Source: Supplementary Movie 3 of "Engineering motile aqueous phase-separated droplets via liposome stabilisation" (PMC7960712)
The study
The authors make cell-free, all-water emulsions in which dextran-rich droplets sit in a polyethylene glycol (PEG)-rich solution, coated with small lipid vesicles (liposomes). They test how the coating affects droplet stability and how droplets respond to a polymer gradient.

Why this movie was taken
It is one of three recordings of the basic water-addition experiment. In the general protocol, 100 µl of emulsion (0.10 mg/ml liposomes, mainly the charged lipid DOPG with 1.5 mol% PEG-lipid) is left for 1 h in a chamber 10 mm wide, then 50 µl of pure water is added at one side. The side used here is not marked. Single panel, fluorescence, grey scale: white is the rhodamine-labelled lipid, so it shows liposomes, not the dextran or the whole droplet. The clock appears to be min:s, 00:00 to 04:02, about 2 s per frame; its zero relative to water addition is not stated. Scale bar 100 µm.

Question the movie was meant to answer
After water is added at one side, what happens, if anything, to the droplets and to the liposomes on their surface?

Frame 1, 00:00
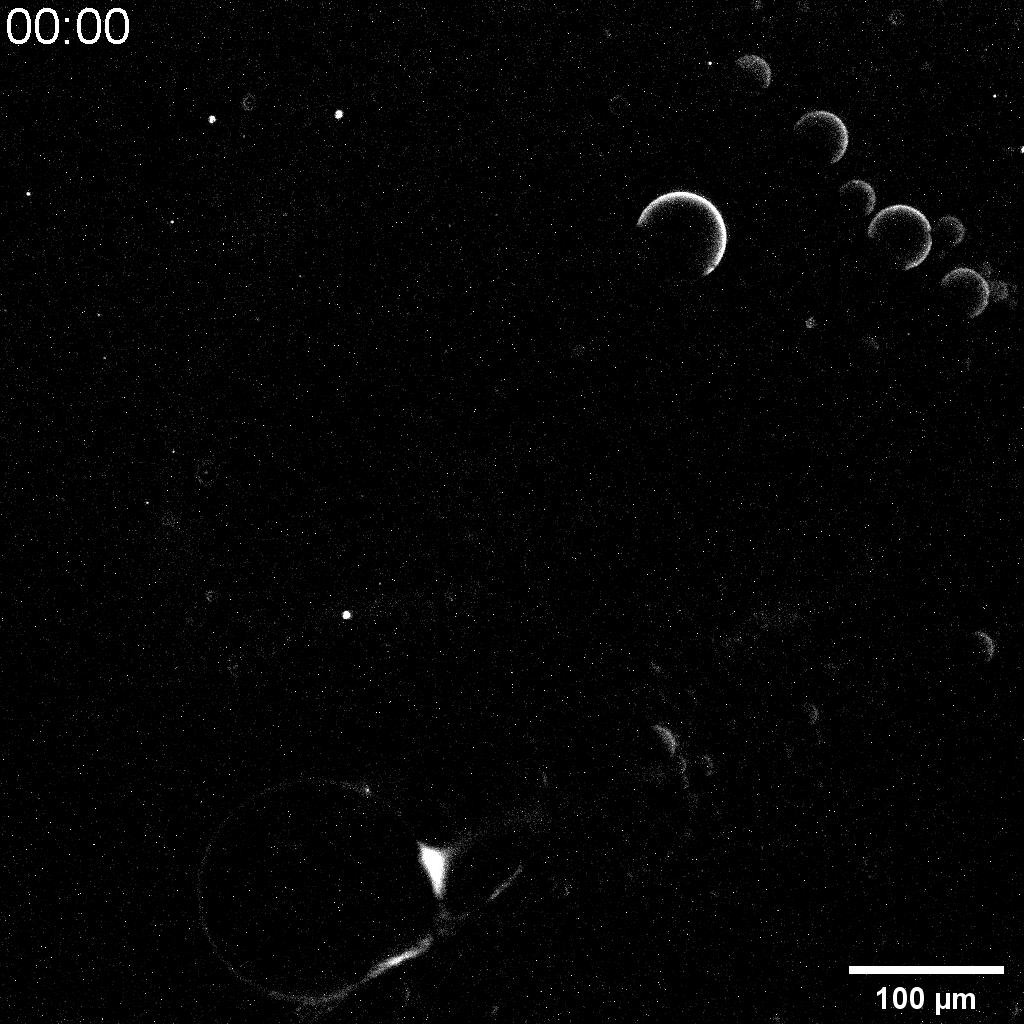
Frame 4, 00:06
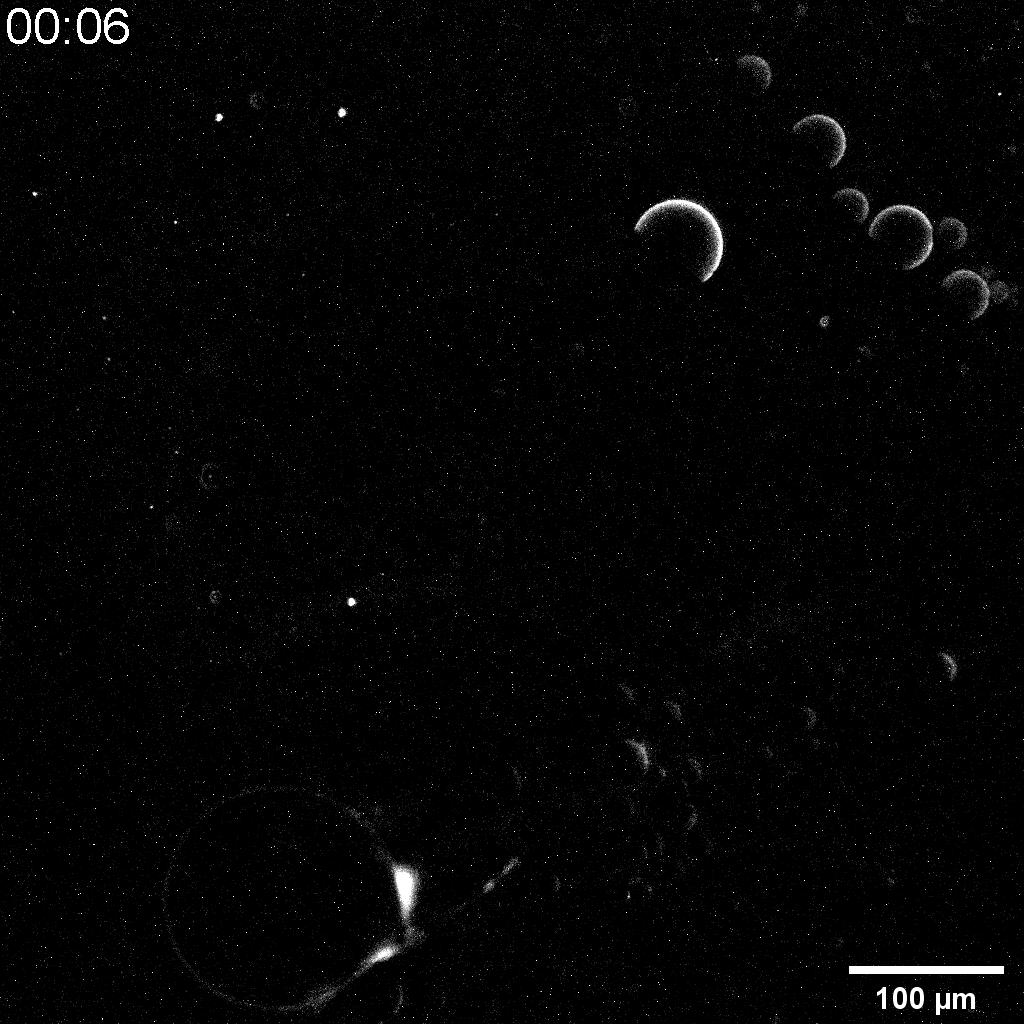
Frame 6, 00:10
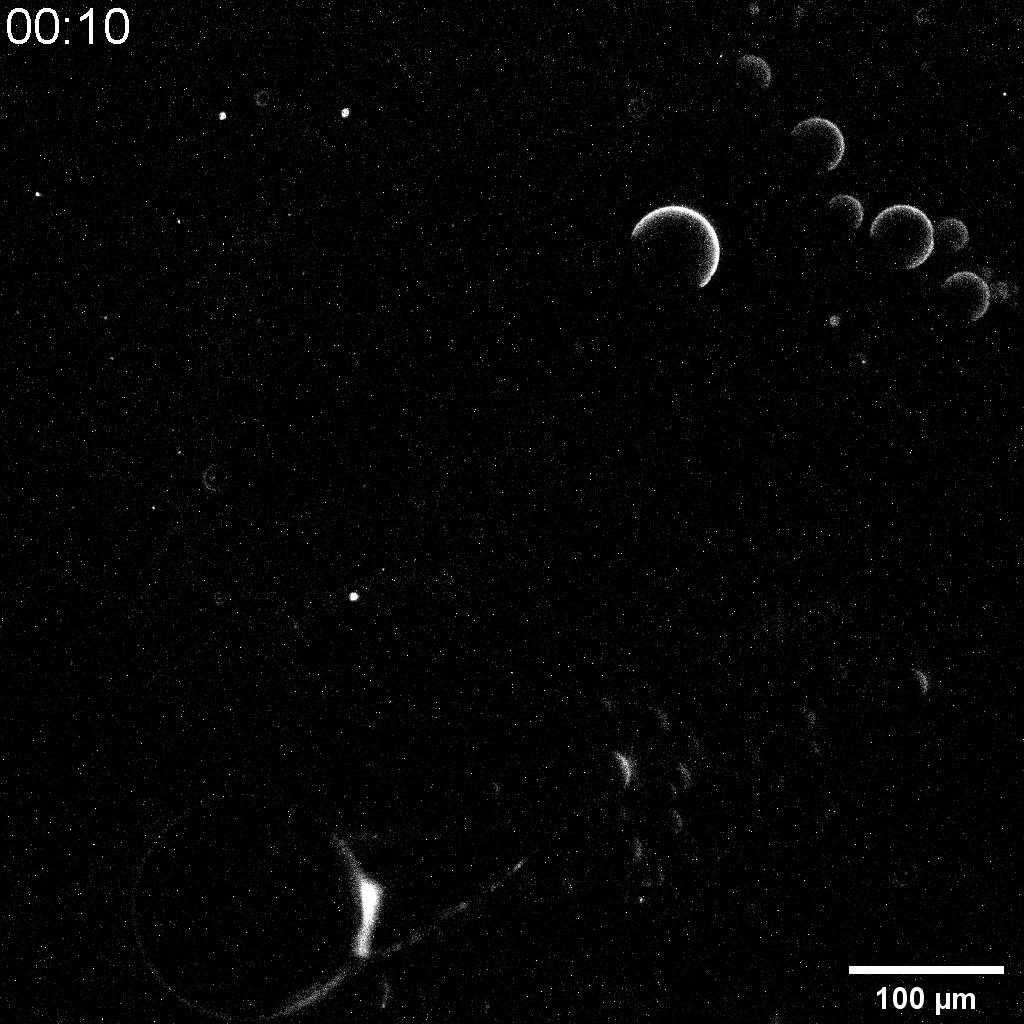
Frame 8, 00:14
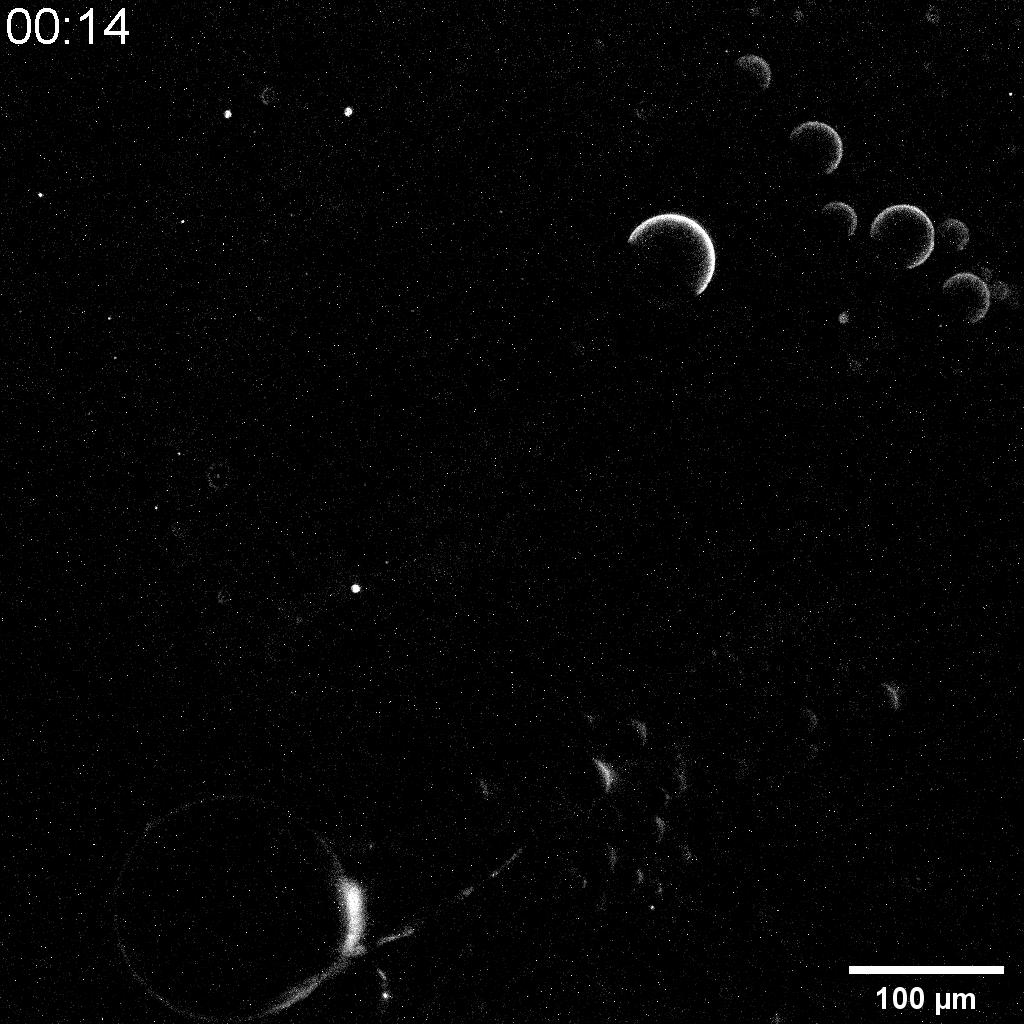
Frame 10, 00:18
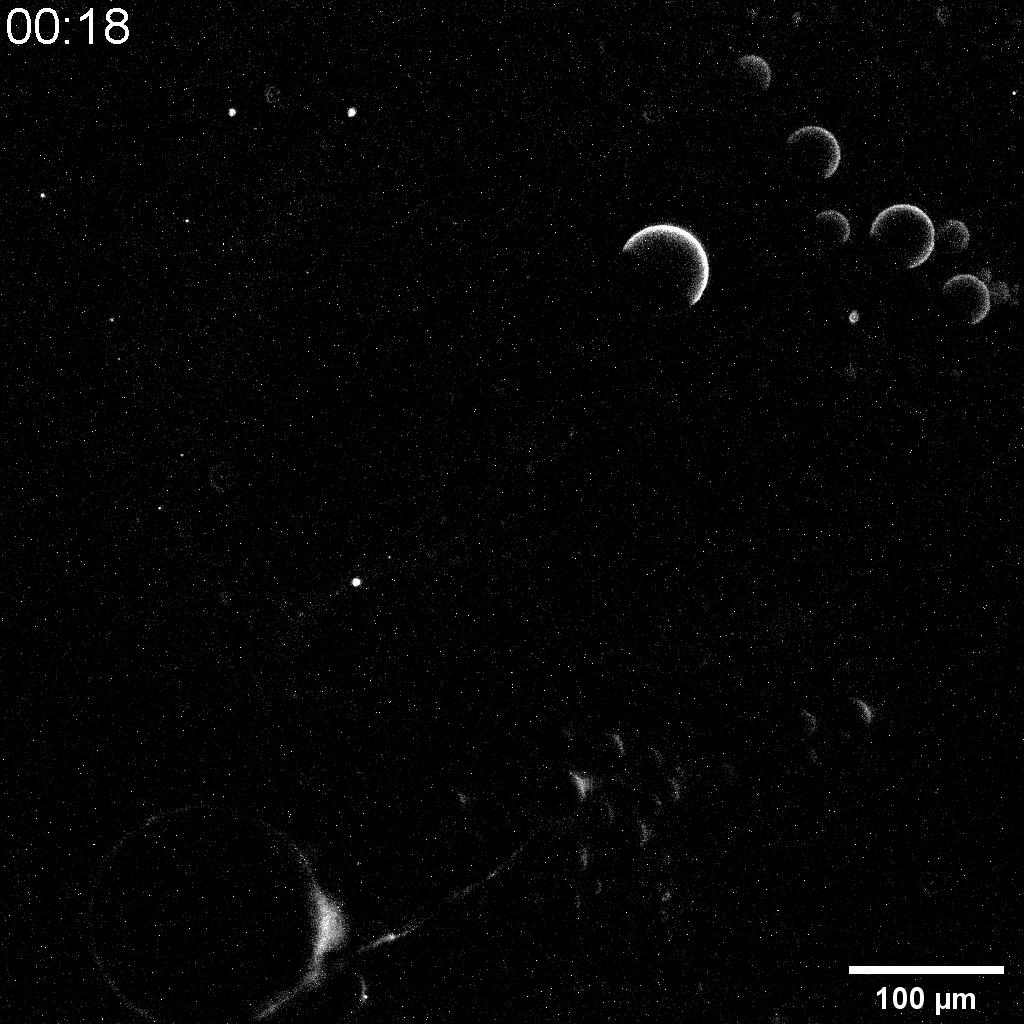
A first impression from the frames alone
A nearly complete liposome coat may hold a droplet still until the coat opens. Seen: the largest droplet starts with lipid around most of its rim and hardly moves for about 2 min, while capped neighbours at a similar position along the travel axis move at 1-3 µm/s. Its coat gradually opens, and only then does it speed up. The 60 µm droplet also gains speed as its cap falls from about 230° to 150°. Established: in stagnant-cap models, adsorbed material that resists surface flow slows a droplet in proportion to the area it covers. Inference: coverage may help set speed, so that opening and speeding reinforce each other. The gradient could equally drive both, and a narrow-capped droplet nearby never moves, so coverage cannot be the only control.

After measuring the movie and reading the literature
A liposome coat delays droplets; paper reports it
A droplet covered over most of its rim in tiny lipid vesicles stays nearly still for about a minute and a half and speeds up as the coat slides to its rear, which the source paper already reports, plots and explains, although some droplets stay put even after their coat has opened.

The causal test cannot be run on these movies: none varies the coat at a fixed gradient. A lag test gave no consistent order, and a matched-position test was mixed: f2 and X, 29 px and 126 s apart with equal caps, differed in speed per radius, 0.44 against 0.31. What follows is correlation, plus the paper's bare-droplet comparison.

The observation is right, for one droplet. Dextran droplets swim toward water because their surface tension differs from front to back. The largest upper-right droplet, 39 µm, starts with lipid round about 275° of its rim and hardly moves over frames 6-31. The coat slides back first, to about 244° by frame 36; speed passes 0.2 µm/s at 96 s and 4 µm/s near 172 s, at 172°. The trend survives three thresholds and the lipid signal does not fall first, so it is not bleaching. In five of six tracked droplets, speed over radius falls near one curve of cap angle; the sixth, U, never travels, and including it drops the fit from 0.81 to 0.20.

In Movie 1, three of three unmerged droplets wait and then go; two others merged first. The largest drifted slowly backward while waiting. In Movie 2 only one of five clearly waits then goes, one was already moving, and three sit still with wide-open caps. In Movie 7, seven of seven bare droplets were nearly still for about the first 40 s; a large one ran just after a merger. So a coat is neither necessary nor sufficient for stillness. Contact with the floor or neighbours probably holds some droplets; this is inferred.

The best explanation remains coat-resisted Marangoni motion, at about 0.65 for a real part in this droplet's delay: swept liposomes build an opposing tension gradient until they are compressed and shed. Cap angle could instead be a gauge of the local gradient. That opening and speeding reinforce each other is untested.

The source paper, the only paper opened, says this already. The uneven coat initially prevents motion, motion starts when the uncovered fraction is about 0.3, and speed rises as liposomes leave. Fig. 4d plots normalised speed against uncovered fraction for 20 droplets; Fig. 5 and its text give 94.8 against 13.6 s to top speed for coated and bare. My onset value, 0.27, agrees.

What is left is small: four counted droplets, one here and three in Movie 2, whose coats open past the stated threshold without travel. I saw no discussion of them in what I read, but ordinary pinning would explain them.

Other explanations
1. Gradient drives cap opening and speed separately (about 0.5 as a large contributor; not exclusive). For: both should follow gradient; U's cap narrows and lipid falls without migration; speed rises near-exponentially, e-folds 15-35 s; equal-arc f2 and X differ in v/R. Against as sole cause: position plus time predicts less well than arc among movers (0.60 v 0.81), weak because arc is itself a response, and reversed when U is included. 2. Contact with floor or neighbours (about 0.35 as contributor for X; about 0.7 for U and the still Movie 2 droplets; inferred, no side view). For: in bare Movie 7 the large middle droplet drifted only slightly for about 56 s and ran right after a merger; another stayed about 100 s; two large ones never travelled; X has small droplets at its edge. Against for X: smooth start. 3. Later arrival of dilution at X (about 0.3 as contributor): f1 and f2 start earlier, to the left; but Y, further right, passes 1 µm/s before X (frame 50 v 71). 4. Threshold, bleaching or saturation (about 0.03): same trend at three thresholds; X's lipid does not fall first. 5. Bulk flow (about 0.1): U stays put, but specks were not measured, and Movie 1's big droplet drifted about 0.2 µm/s away from its later direction before onset, so some background drift exists.

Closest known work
PMC7960712, the source, is the only paper opened: same effect, mechanism and plot. What is left beyond it is only the still droplets with open caps and the waiting bare droplets. Abstracts seen in search only: PMC9934013, trace surfactant Marangoni stress on superhydrophobic surfaces, same principle, no migrating droplets; PMC13624651, jammed particle cap on laser-heated droplets, different drive; PMC9684484, Marangoni transport in an aqueous two-phase system, no coat. LeVan and Newman 1976 is cited by the supplement, not opened.

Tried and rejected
Withdrawn: 'five of five' in Movie 1; a check shows droplets 'near' and 'lowleft' merge near frame 48. Withdrawn: that specks do not move with the runners; not measured. Rejected: bleaching or threshold shrinkage for X; coat as necessary for stillness (Movie 7); open coat as sufficient for motion (U; Movie 2 a, b, d). Inconclusive: lag test, and matched-position test, whose nearest pairs are 29-39 px and 44-126 s apart. Arc R² of 0.81 depends on leaving U out (0.20 with it). Not usable: A after frame 19, X after 97, U centre after about 96; first and last 3 speed values of each track; Movie 2 a after frame 57, when the fit radius jumps. Movie 7's tracker jumps at mergers, so no launch speeds are quoted. Five literature queries, open papers only.

